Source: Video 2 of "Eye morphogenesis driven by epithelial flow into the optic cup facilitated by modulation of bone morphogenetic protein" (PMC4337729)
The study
The authors film living zebrafish embryos in 4D by confocal or multiphoton microscopy while the optic vesicle, a two-layered outgrowth of the brain, becomes the optic cup. They follow where cells of its lens-facing and lens-averted layers go, and test what influences this.

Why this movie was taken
It is the drug-treated counterpart of movies of untreated embryos. A wild-type embryo was injected with H2B-GFP RNA (green, marks cell nuclei; labelling may be mosaic) and treated with aphidicolin, a DNA polymerase inhibitor used to block cell proliferation (10 µg/ml), from 5 h before imaging. Single panel. Imaging started at 17 hours post fertilisation, one frame per 10 min; 97 frames, so about 16 h if each frame is one time point. The view is probably dorsal, like the control figure, but this is not stated for the movie. Whether it shows one optical section or a projection is not stated. No scale bar or clock is visible in the two frames seen.

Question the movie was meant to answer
How do the cells of the developing eye behave over time when proliferation is inhibited, compared with untreated embryos?

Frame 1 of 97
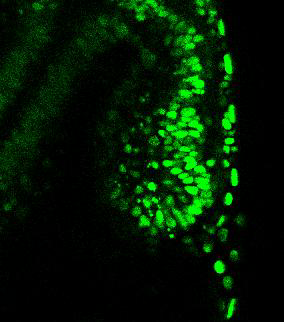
The optic vesicle, a flattened outgrowth of the forebrain, is still at the two-layered stage and has not folded into a cup. H2B-GFP sits in chromatin, so each signal is a nucleus. The lens-facing layer is probably the dense band of nuclei elongated across the epithelium and stacked at several depths, as in a pseudostratified neuroepithelium. Its outer face is fairly straight and shows no clear invagination. The sparser, rounder and dimmer nuclei on the brain side probably belong to the lens-averted layer, although depth and mosaic labelling could also dim them. Across a narrow gap, surface ectoderm forms a thin row of mostly flattened nuclei; where they crowd opposite the vesicle, the lens placode may be starting.

In normal zebrafish, the lens-facing layer bends around the lens while many lens-averted cells move around the rim into the future neural retina, leaving few behind as pigment epithelium. Aphidicolin stalls DNA replication, so the experiment asks whether these movements need new cells pushing from behind or can proceed by rearrangement alone. After 5 h of drug, the epithelium remains organised. A few tiny bright specks among the nuclei near one end of the vesicle could be fragments of dying cells, a plausible result of replication stress, but one frame cannot establish that or show that division has stopped.

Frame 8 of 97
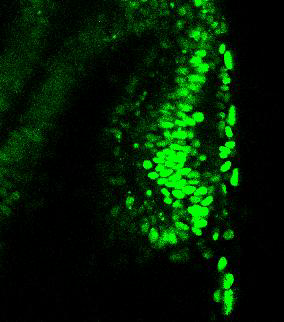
The lens-facing layer is starting to bend, and brain-side cells are probably already moving toward the rim. Over about 70 min, mid-region nuclei shift roughly one nuclear length toward the brain while those near one end stay close to the surface ectoderm, so the once fairly straight nuclear front now has a shallow hollow. This probably marks early invagination, with basal ends of the neuroepithelial cells narrowing as their nuclei crowd toward the apical side. H2B-GFP does not show cell outlines, however, so nuclear migration could contribute.

On the brain side of that same end, the sparser nuclei drift the opposite way, along the vesicle toward the rim, by roughly two nuclear lengths. Simple drift of the eye would carry both faces the same way, so this fits the start of flow around the rim. The nuclei are dim, though, and none is followed through the turn.

Opposite the hollow, some ectodermal nuclei now lie two deep, consistent with lens placode thickening. The small specks persist through much of the interval and then become sparse, which fits clearance of dying-cell debris but does not prove it. Bending has apparently begun under aphidicolin, though these frames do not confirm that division is blocked.

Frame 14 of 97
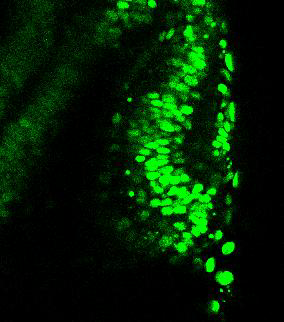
The lens-facing layer keeps folding, and its shallow hollow becomes a clear concavity over about 60 min. Mid-region nuclei move about one and a half nuclear lengths toward the brain while the two tips stay nearer the surface, so the nuclear band is now V-shaped. A nucleus-poor zone widens on its lens side. It is probably filled largely by the cells' basal processes, since basal constriction with nuclei held apically would produce this pattern, but H2B-GFP cannot show it.

Bending is not the whole story. In the crowded arm, lens-facing nuclei move brainward as fast as the mid-region, while the dim nuclei on the brain side of the same rim keep moving toward it. The tip is not left empty, so cells are probably flowing around this rim into the retina, although no single nucleus is seen making the turn.

Opposite the hollow, ectodermal nuclei gather into a compact cluster two to three deep that bulges inward, strengthening the case for a lens placode.

No clear mitotic figures or separating daughters appear in the neuroepithelium, which fits a division block, though 10-min sampling could miss some. Compact bright bodies persist on the brain side and new fragments appear in the ectoderm, so the earlier hint of debris clearance looks wrong; some cell death probably continues while folding proceeds.

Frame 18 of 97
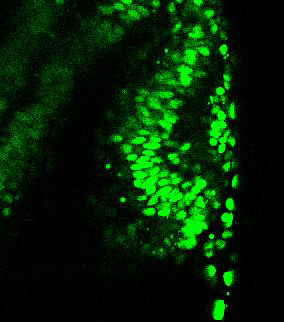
The optic cup keeps deepening by small steps as cells slide into it. Over about 40 min the mid-region nuclei and the lens-facing nuclei of the crowded arm both move brainward by a little over one nuclear length, while that arm's tip stays beside the ectoderm. On the brain side of the same rim, dim nuclei move toward the tip by nearly one nuclear length. Local bending and whole-eye drift cannot explain such opposite movement on the two faces; flow of lens-averted cells around the rim would, though the turn itself is not seen.

The lens placode also gains depth: its loose column of nuclei becomes a rounder cluster about three deep, directly opposite the hollow. Cells probably gather there from the adjacent ectoderm, since no divisions are evident within the cluster, although others could enter focus.

A few nuclei now become distinct in the nucleus-poor zone, at first dimly and then brightly over the last 20 min. The zone therefore is not purely basal processes; these are probably neuroepithelial nuclei lying more basally or coming into focus.

Compact bodies persist on the brain side, consistent with continuing low-level cell death that does not stop folding.

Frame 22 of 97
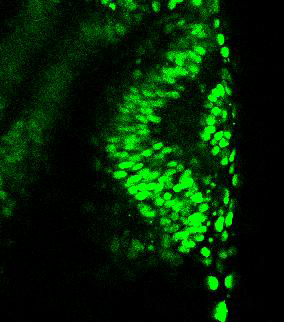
The retina folds deeper while cells on the two faces of one rim move in opposite directions. Over about 40 min, nuclei at the mid-region and along the lens-facing side of the crowded arm step brainward together by nearly two nuclear lengths, while both arm tips stay close to the ectoderm. Outside that rim, dim nuclei move toward the tip; one can be followed for nearly a nuclear length over the last 20 min. Cells probably feed around this rim into the arm as the sheet slides inward, so bending alone does not account for the deepening. Other work sees cells involute around the rim from this age (PMC5110244).

The nucleus-poor zone between retina and placode widens, as expected if basal ends shorten or narrow while nuclei stay apical, although cell outlines remain unseen. The nuclei that appeared within this zone now look like the basal edge of the crowded arm: they share its slanted alignment and shift brainward with it.

The lens placode stays two to three nuclei deep and bulges slightly farther inward, with no clear division supplying it.

The compact brain-side bodies fade one after another, through clearance or loss of focus, while small fragments appear between the eye and ectoderm.

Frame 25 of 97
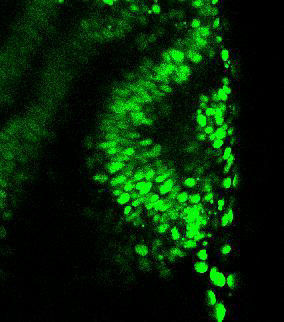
The optic cup keeps deepening while the lens placode rounds up. Over 30 min the nuclei at the base of the fold and along the lens-facing side of one arm step brainward by more than one nuclear length, while the arm tips stay near the ectoderm, so the eye still gains depth with no clear division figures. Placode nuclei draw into a shorter, thicker cluster, about three deep, that protrudes toward the hollow; local cell gathering would explain this, although H2B-GFP shows no cell boundaries.

Outside the rim of that arm, the rounded nucleus followed earlier brightens and continues slowly toward the rim, against the brainward movement of the retina beside it. It is probably a lens-averted cell in the stream toward the rim, though a cell just outside the eye cannot be excluded and it has not reached the turn. Beyond the rim, more large nuclei line up beside the ectoderm; these are probably periocular mesenchyme, perhaps neural crest, arriving or entering the plane.

One bright nucleus also appears suddenly at the retina's basal side and stays, more likely a focal change than a birth. Small fragments near the ectoderm come and go, consistent with limited cell death.

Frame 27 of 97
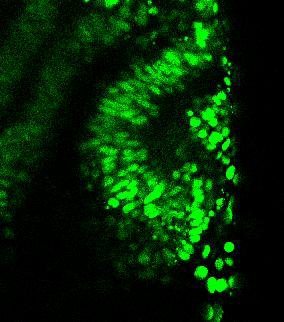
The retina curves more fully into a cup around the growing lens placode. Over 20 min the nuclei at the base of the fold shift about one nuclear length brainward while both arms keep their ends near the ectoderm. Nuclei in the arm away from the periocular cells now look more elongated and converge toward the hollow, as expected if wedge-shaped neuroepithelial cells are packing radially. The placode also protrudes farther into the hollow.

At the other rim, a bright clump opens into a curved chain of nuclei that runs from the outer, brain-side edge around the tip to the retina's basal face and lengthens toward the hollow. Cells flowing around the rim would produce this chain, and the movement on either side supports it: nuclei outside the rim keep moving rimward while those on its lens-facing side keep moving brainward. The distinct outer nucleus dims but still moves rimward by over half a nuclear length. Many nuclei change brightness together, so a focal shift may contribute, and none is followed through the turn itself. Fragments persist near the rim, and I see no clear mitosis.

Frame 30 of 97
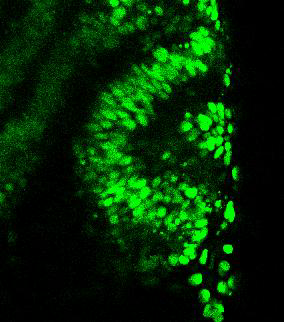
The optic cup keeps deepening without visible division, and both arms now behave as moving sheets. Over 30 min the nuclei at the base of the fold and those on the lens-facing side of the arm beside the periocular cells step brainward together, by well over one nuclear length. In the far arm, nuclei settle into clear radial rows, as expected of an ordered neuroepithelium. A bright clump of nuclei just beyond its tip moves lensward and closes up to it, so this arm is probably gaining cells at its rim too.

The lens placode edges inward and its nuclei look more distinct from a row of flatter nuclei along its outer side, probably overlying ectoderm.

At the periocular rim, the inner part of the curved chain loosens into scattered, mostly rounded nuclei, while its outer part persists around the tip. The scattered nuclei still travel brainward and those outside the rim still move outward and slightly rimward, so the loss of a neat chain does not count against flow around this rim. The arm may be cut more obliquely as it curves through the focal plane.

One nucleus in the hollow brightens and moves steadily brainward at about the pace of the nearby retina. It may be a basally placed neuroepithelial nucleus, or a mesenchymal cell between lens and retina.

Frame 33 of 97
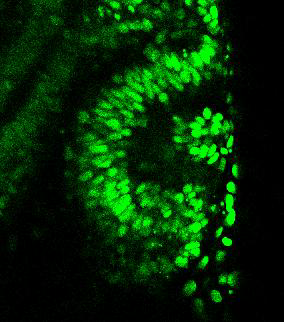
The retina is changing from a V-shaped fold into a rounder cup, as its base and the corner beside the periocular arm acquire the radial order already seen in the far arm. Over 30 min, nuclei at the base step brainward, and the crowded clump at the corner resolves into elongated nuclei pointing toward the hollow. Wedge-shaped neuroepithelial cells with narrow basal ends would pack this way, though a changing section plane may sharpen the pattern. The periocular arm stays scattered and mostly rounded, but its lens-facing nuclei stream brainward by about one and a half nuclear lengths, at least as fast as the base, so the corner is probably being filled from this arm.

At the far rim, the bright clump that lay beyond the tip becomes continuous with the arm, which lengthens toward the lens.

The lens placode moves farther in, and its nuclei spread from a compact clump into groups around a dimmer centre. Its cells may be arranging radially into a solid lens mass, but H2B-GFP shows no boundaries.

The nucleus in the hollow continues brainward but fades until nearly lost, so its identity remains open. Isolated dim nuclei show along the retina's outer face, possibly remaining lens-averted cells. I see no clear mitosis, so shaping again proceeds without evident division.

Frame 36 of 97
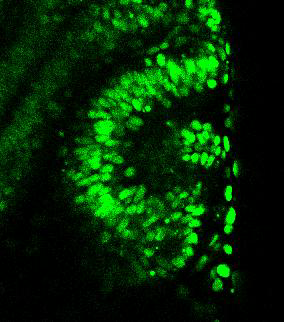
The optic cup is closing around a lens that is becoming a distinct ball. Over 30 min the lens nuclei form a rounder ring around a dimmer centre, with elongated nuclei along one side pointing inward, while flat nuclei remain outside it. This supports radial packing of lens cells under an overlying ectoderm, although the boundary between them cannot be seen. The lens also moves about one nuclear length farther into the cup, while its innermost dim nuclei fade.

The retina's base still steps brainward, though it is beginning to slow. The lens-facing nuclei of the periocular arm keep their pace, about half a nuclear length every 10 min, so they close on the base rather than simply riding with it; cells sliding in from the rim would do this. This arm also shows a neater row along its lens-side edge, so neuroepithelial order is probably spreading there. The far rim curls toward the lens as the former clump becomes its end, while nearby ectoderm barely moves.

The nucleus thought nearly lost in the hollow brightens again and reaches the retina's basal face, favouring a basally placed neuroepithelial nucleus. A few flattened nuclei appear outside the far rim, either pigment epithelium or mesenchyme. Small bright bodies suggest continuing limited cell death, and I see no clear mitosis.

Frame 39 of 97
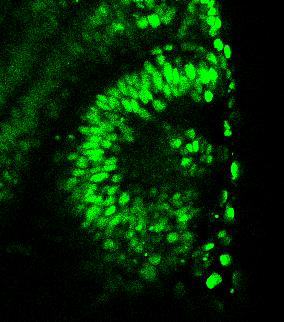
The retinal base slows while the periocular arm and the lens keep moving brainward, so the cup rounds by filling rather than by deepening. Over 30 min the base shifts by about half a nuclear length, but lens-facing nuclei of the periocular arm travel about one and a half, converging on it. At the base and corner, crowded clumps resolve into elongated nuclei pointing toward the hollow, as expected of packed neuroepithelial cells, and the base and far arm form a smooth, radially ordered arc. The far rim curls a little farther toward the lens.

The lens moves about one nuclear length deeper, opening a nucleus-free gap toward the ectoderm; this probably reflects lens separation. Its ring also thins stepwise to a few scattered nuclei, more likely because the section now cuts nearer its edge. The periocular arm's neat row dissolves too, so the earlier suggestion of spreading order there is weaker.

The nucleus followed through the hollow joins the retina's basal edge, strengthening its neuroepithelial identity. Flattened nuclei still line the far arm's outer face without rounding its rim. New fragments beside the periocular rim suggest continuing cell death; no clear mitosis appears.

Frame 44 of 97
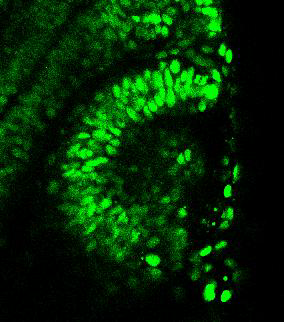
The retina closes further around the lens, as the far rim continues to curl inward and the periocular arm streams toward the base. Over 50 min the far rim moves steadily toward the cup opening. Its arm keeps crisp radial rows, as expected if an ordered neuroepithelium bends as a sheet. The base makes only a modest brainward shift, while nuclei in the periocular arm travel about two nuclear lengths the same way, so retinal cells are probably still being added from that side.

The lens drifts brainward and dims to a bright pair of nuclei within a faint rounded mass, separated from the flat ectodermal nuclei. This fits lens separation, with the section now nearer the lens edge. The pair persists without separating, so it gives no sign of division.

The periocular arm stays dim and disordered. A large nucleus on its outer side brightens and holds its place as the retinal nuclei beside it move brainward, so it belongs to a different stream from theirs, perhaps cells bound for the rim. Specks behind the base fade as fragments persist beside the periocular rim, consistent with limited death and clearance. A compact round body in the base appears to shift from the basal toward the apical side, but could be a dying nucleus; I see no clear mitosis.

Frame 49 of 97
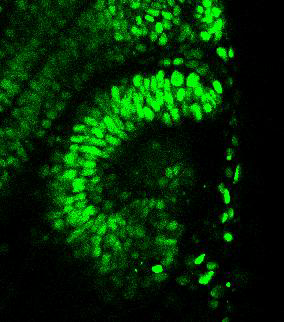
The retina continues to close around the lens, now with cleaner radial order at its base. Over 50 min the base shifts brainward in small steps and the far arm's inner edge moves toward the lens, while nuclei in the periocular arm move about two nuclear lengths toward the base. Base nuclei become sharper, stacked and elongated toward the hollow, as expected if cells arriving from the arm pack radially there, although a cleaner section could contribute.

The periocular rim now shows a short row of elongated nuclei along its ectoderm-facing edge, so some order reappears there. The bright pair of lens nuclei dims and drifts brainward without clearly separating.

The large nucleus outside the periocular arm shrinks, then appears in one frame as two equal, parallel compact bars well over a nuclear length apart. Paired bars look like separating daughters, but fragments already lay beside it and only one body can be followed, so death or a second nucleus in focus also fits. That body regains size over the next 30 min and moves toward the rim. I see no clear mitosis in the radially ordered retina, and fragments near the ectoderm become sparse, perhaps through clearance.

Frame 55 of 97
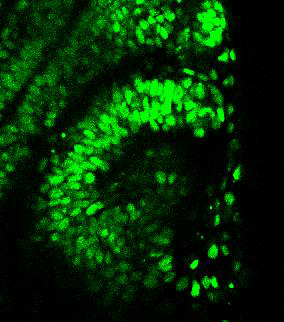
The retina keeps closing around the lens, again without a clear division. Over 60 min the far arm moves lensward by about two nuclear lengths while nearby ectoderm hardly moves, and the base is almost still. A rounded nucleus emerges at the far rim's lens-facing edge and then creeps inward at about the arm's pace, so it is probably carried by the bending sheet rather than migrating independently.

Nuclei near this rim's tip fan out, some lying across the radial rows, and an elongated nucleus on its outer margin moves lensward with the arm. Outside them, flattened nuclei form a curved line following the rim, probably pigment epithelium or mesenchyme. The base loses some of its crisp radial order, and rounder nuclei appear at its basal edge, through altered packing or a changed section.

At the periocular rim, the surviving bright body is again a nucleus. It moves another nuclear length rimward and joins the row at the arm's ectoderm-facing edge, while the arm's nuclei stream the other way, toward the base. A cell passing from the outer face into the rim would look like this, so the earlier suggestion of its death is weaker.

The lens pair becomes rounder and clearer, without separating progressively. Specks persist behind the base, consistent with limited death elsewhere.

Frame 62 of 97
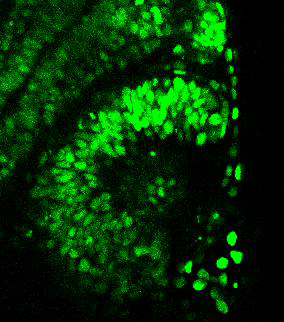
A cell nucleus slides along the far rim's margin while the retina keeps its cup form and cell death appears more clearly inside it. Over 70 min the far arm's inner edge moves only about half a nuclear length lensward and its rounded rim nucleus enlarges, then stays put. Meanwhile the elongated nucleus at the rim's outer margin becomes a thin crescent and moves about two nuclear lengths, from the tip toward the lens-facing edge. It is therefore not simply carried with the arm; it is probably a marginal cell passing around the rim, although a neighbour entering focus along the crescent could mimic part of this.

From about halfway, small round bodies appear among this arm's nuclei and along its basal edge, and one later lies free in the gap toward the lens. These are probably apoptotic fragments shed basally, as replication stress could cause.

The lens pair gives way to a ring-like group of about six smaller nuclei, several appearing within 20–30 min. A changed section through the lens explains this better than division.

Beside the ectoderm, one nucleus rounds and brightens, drifts inward, then fades without visible daughters; it may be dying or leaving focus. Large nuclei accumulate near the periocular rim, probably mesenchyme.

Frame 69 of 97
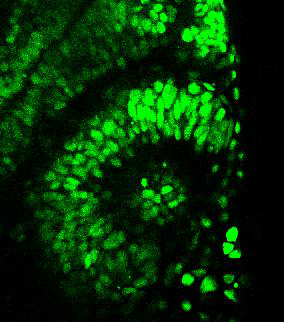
The far arm of the retina regains strong radial order as it slides toward the ectoderm. Over 70 min its mixed, partly rounded nuclei become long, parallel columns pointing at the lens, and its basal edge smooths into an arc, as expected of packed, elongated neuroepithelial cells. The crescent nucleus at the rim's margin reaches the lens-facing corner early on and then stays there. The flattened nuclei on the arm's outer face advance rimward at about the pace of a rounded retinal nucleus beneath them. They are therefore probably carried with the arm rather than crawling over it.

The lens group grows gradually from about six small nuclei to a rounded cluster of a dozen or more. A section nearer the lens centre explains this best, and may also sharpen the far arm.

A second rounded nucleus, just inside the rim, becomes a short bar about 10 min into the interval, and by the next frame it is gone, with smaller bodies near its place. A metaphase plate is possible, but no daughters can be followed, and a dying or tilting nucleus also fits. The small bodies within the arm largely disappear, while the free one persists and drifts lensward, suggesting limited death rather than spreading damage.

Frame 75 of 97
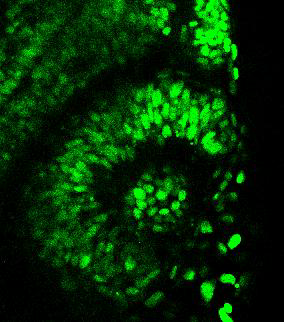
The cup holds its shape while one retinal cell near the far arm's basal edge probably dies. Its elongated nucleus lies clearly at that edge early on, shrinks and sprouts specks about 40 min into the hour, and is reduced to scattered fragments within another 10 to 20 min. Such fast breakup suggests apoptosis, plausibly from replication stress, and no paired daughters form. The free body in the gap fades within about 20 min, so its earlier persistence was temporary.

Closer to the rim, another elongated nucleus joins its neighbour in a hooked bright group, which then compacts. Nuclei crowding at the curved edge or overlapping in depth could explain this; it does not show cells turning the rim.

Base nuclei lie more clearly along lines toward the lens, strengthening radial order, while the far arm loosens slightly. The lens cluster fills out gradually with more rounded nuclei, again probably a section nearer its centre. The flattened nucleus outside the far arm fades without turning the rim.

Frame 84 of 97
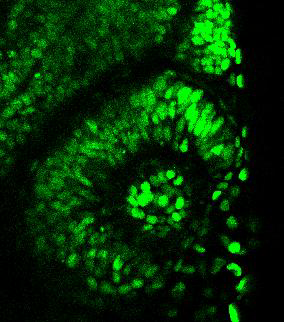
The far arm of the retina recovers its strong radial order and extends slightly around the lens, while another small wave of cell death passes through the retina. Over 90 min this arm's bright nuclei lengthen into parallel columns and its hooked rim group opens into separate nuclei, so that group was more likely crowding or overlap than a fused structure. The dense neighbouring placode, probably olfactory, shifts in much the same direction, so general growth or drift may contribute.

A rounded nucleus at the basal edge gives way to compact bodies within about 20 min; more bodies then appear toward the base and mostly vanish within the hour. This fits apoptosis and clearance. The elongated nucleus that brightens at this edge near the end is probably entering focus.

Lens nuclei spread into a clearer ring around a central one. Side-by-side lens nuclei appear briefly but regroup, so division is unsupported. At the periocular rim, nuclei line up into a curved outer row, suggesting a rounded margin. Inside it, a bright nucleus lengthens and in the last 20 min a smaller one lies in line with it. This could be a late division, but the bodies are unequal and no plate is seen, so overlap or a second nucleus entering focus is as likely.

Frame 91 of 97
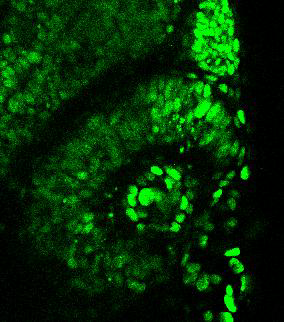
Cell death now recurs in the far arm of the retina while the cup keeps its overall form. The elongated nucleus at its basal edge breaks into a chain of fragments within about 10 min. These mostly clear over the next 20 min, then new compact bodies form nearby and scattered specks spread deeper into the arm. This fits repeated apoptosis, plausibly from replication stress; the nucleus I thought was entering focus was therefore probably about to die. The arm's dense columns loosen into fewer bright nuclei.

The lens changes from a cluster into a clearer ring of elongated nuclei, mostly lying along its circumference around a nucleus-poor interior with one large bright nucleus. An epithelium enclosing differentiating fibre cells could look like this, but so could a changed section. Two adjacent ring nuclei result from a dim one brightening beside its neighbour, not a visible division.

The base and periocular arm dim and lose radial order, and the curved outer row at that rim dissolves. Brain nuclei change too, favouring a focal shift. Periocular nuclei gather near the rim, but none turns it.

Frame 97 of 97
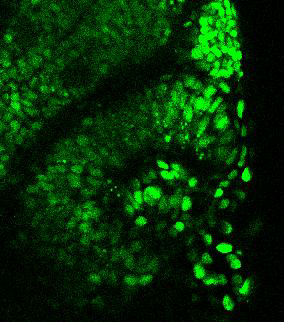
The retina ends the movie as a cup around a rounded lens, with cell death still under way. In the far arm, fragments persist near the basal edge throughout these 60 min, with some along the border of the gap. From about 20 min in, a second group of tiny specks gathers between the base and the lens, then dwindles. Apoptosis, plausibly from replication stress, therefore probably extends beyond the far arm.

One elongated far-arm nucleus becomes plump, then rounder, over the last 20–30 min. It could be entering mitosis, dying or tilting in the section, but no daughters appear. The lens ring loosens as its retina-facing nuclei regroup, while the large inner nucleus stays whole, perhaps in a differentiating fibre cell. Nuclei at the retinal base and in the brain become more distinct together, favouring a focal shift.

Overall, folding, lens rounding and a long stream of nuclei from the periocular rim toward the base proceeded without a clear retinal division. Opposite movement on the two faces of that rim makes flow of lens-averted cells into the retina probable under the drug, although no brain-side nucleus was followed all the way round and the block itself was not measured.

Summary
The eye forms when a two-layered outgrowth of the brain folds around the lens while cells slide into it from its rims. At the start (17 hpf), the lens-facing neuroepithelium is nearly flat. It begins to bend within about 70 min and is clearly concave by about 2 h, with its ends near the ectoderm. Basal constriction probably helps, but nuclei alone cannot show it. From early on, the two faces of the periocular (probably posterior) rim move in opposite directions: brain-side nuclei, probably lens-averted, move toward the rim, while lens-facing nuclei stream brainward at up to half a nuclear length per 10 min. After about 5 h the base slows but this stream continues until about 9 h, so cells converge on the base as it becomes radially ordered. The far arm gains a clump of nuclei at its tip (4–6 h) and curls around the lens. Ectodermal nuclei gather into a lens placode by 2–4 h; the lens then moves into the cup and leaves a gap beneath the surface by about 6 h. Dying-cell fragments probably occur throughout, and recur in the far arm from about 9 h. The movie ends at 33 hpf with a cup around a lens ring; changes in section may explain much of the late variation in order and lens size.

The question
With aphidicolin, retinal cells still fold, pack radially, enclose a lens and probably still flow around the rim. Compare frames 1, 14, 25, 39 and 62 for folding, and frames 9–46 for the opposite movement on the two faces of the periocular rim. One outer nucleus can be followed toward that rim (frames 20–28) and another joins its edge (frames 47–54); at the far rim a marginal nucleus slides to the lens-facing side (frames 55–63). No nucleus was followed through a complete turn. The untreated embryo (Video 4) shows the same opposing flow at its posterior rim, and folding here is no later than there, so pushing by new cells does not seem to be needed. Other work agrees that the retina still forms when division is blocked (PMC5380436), and describes rim involution mainly at the posterior border (PMC5110244). No clear retinal division was seen, but three division-like events remain open (frames 46, 63 and 83–84). Ten-minute sampling can miss mitoses, and the block, made here with less drug than in that work, was not measured. Final size and cell number cannot be compared from single sections.

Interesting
1. Death recurs near the far arm's basal edge (frames 62–97), with nuclei fragmenting in 10–20 min. Fragmentation is fairly certain; apoptosis from replication stress is probable. Stain for active caspase-3 and γH2AX, with vehicle controls, and test p53 knockdown: less death would support a damage response.

2. The periocular arm keeps streaming into a base that has nearly stopped (frames 36–55). Cells must be packing more tightly, spreading in depth or replacing others. I am fairly sure of the stream, unsure of where the cells go. Photoconvert lens-averted cells at the rim and follow them in z-stacks with a membrane marker, treated and untreated.

3. A dense cluster beside the far arm, probably the olfactory placode, becomes compact by frame 62 and large by frame 97. Convergence could build it without division: blocking proliferation does not disturb its normal shaping (PMC5561127). I am moderately sure it grows, less sure how, because drift or focus may contribute. Photoconvert surrounding cells and count EdU- and phospho-histone H3-positive nuclei.

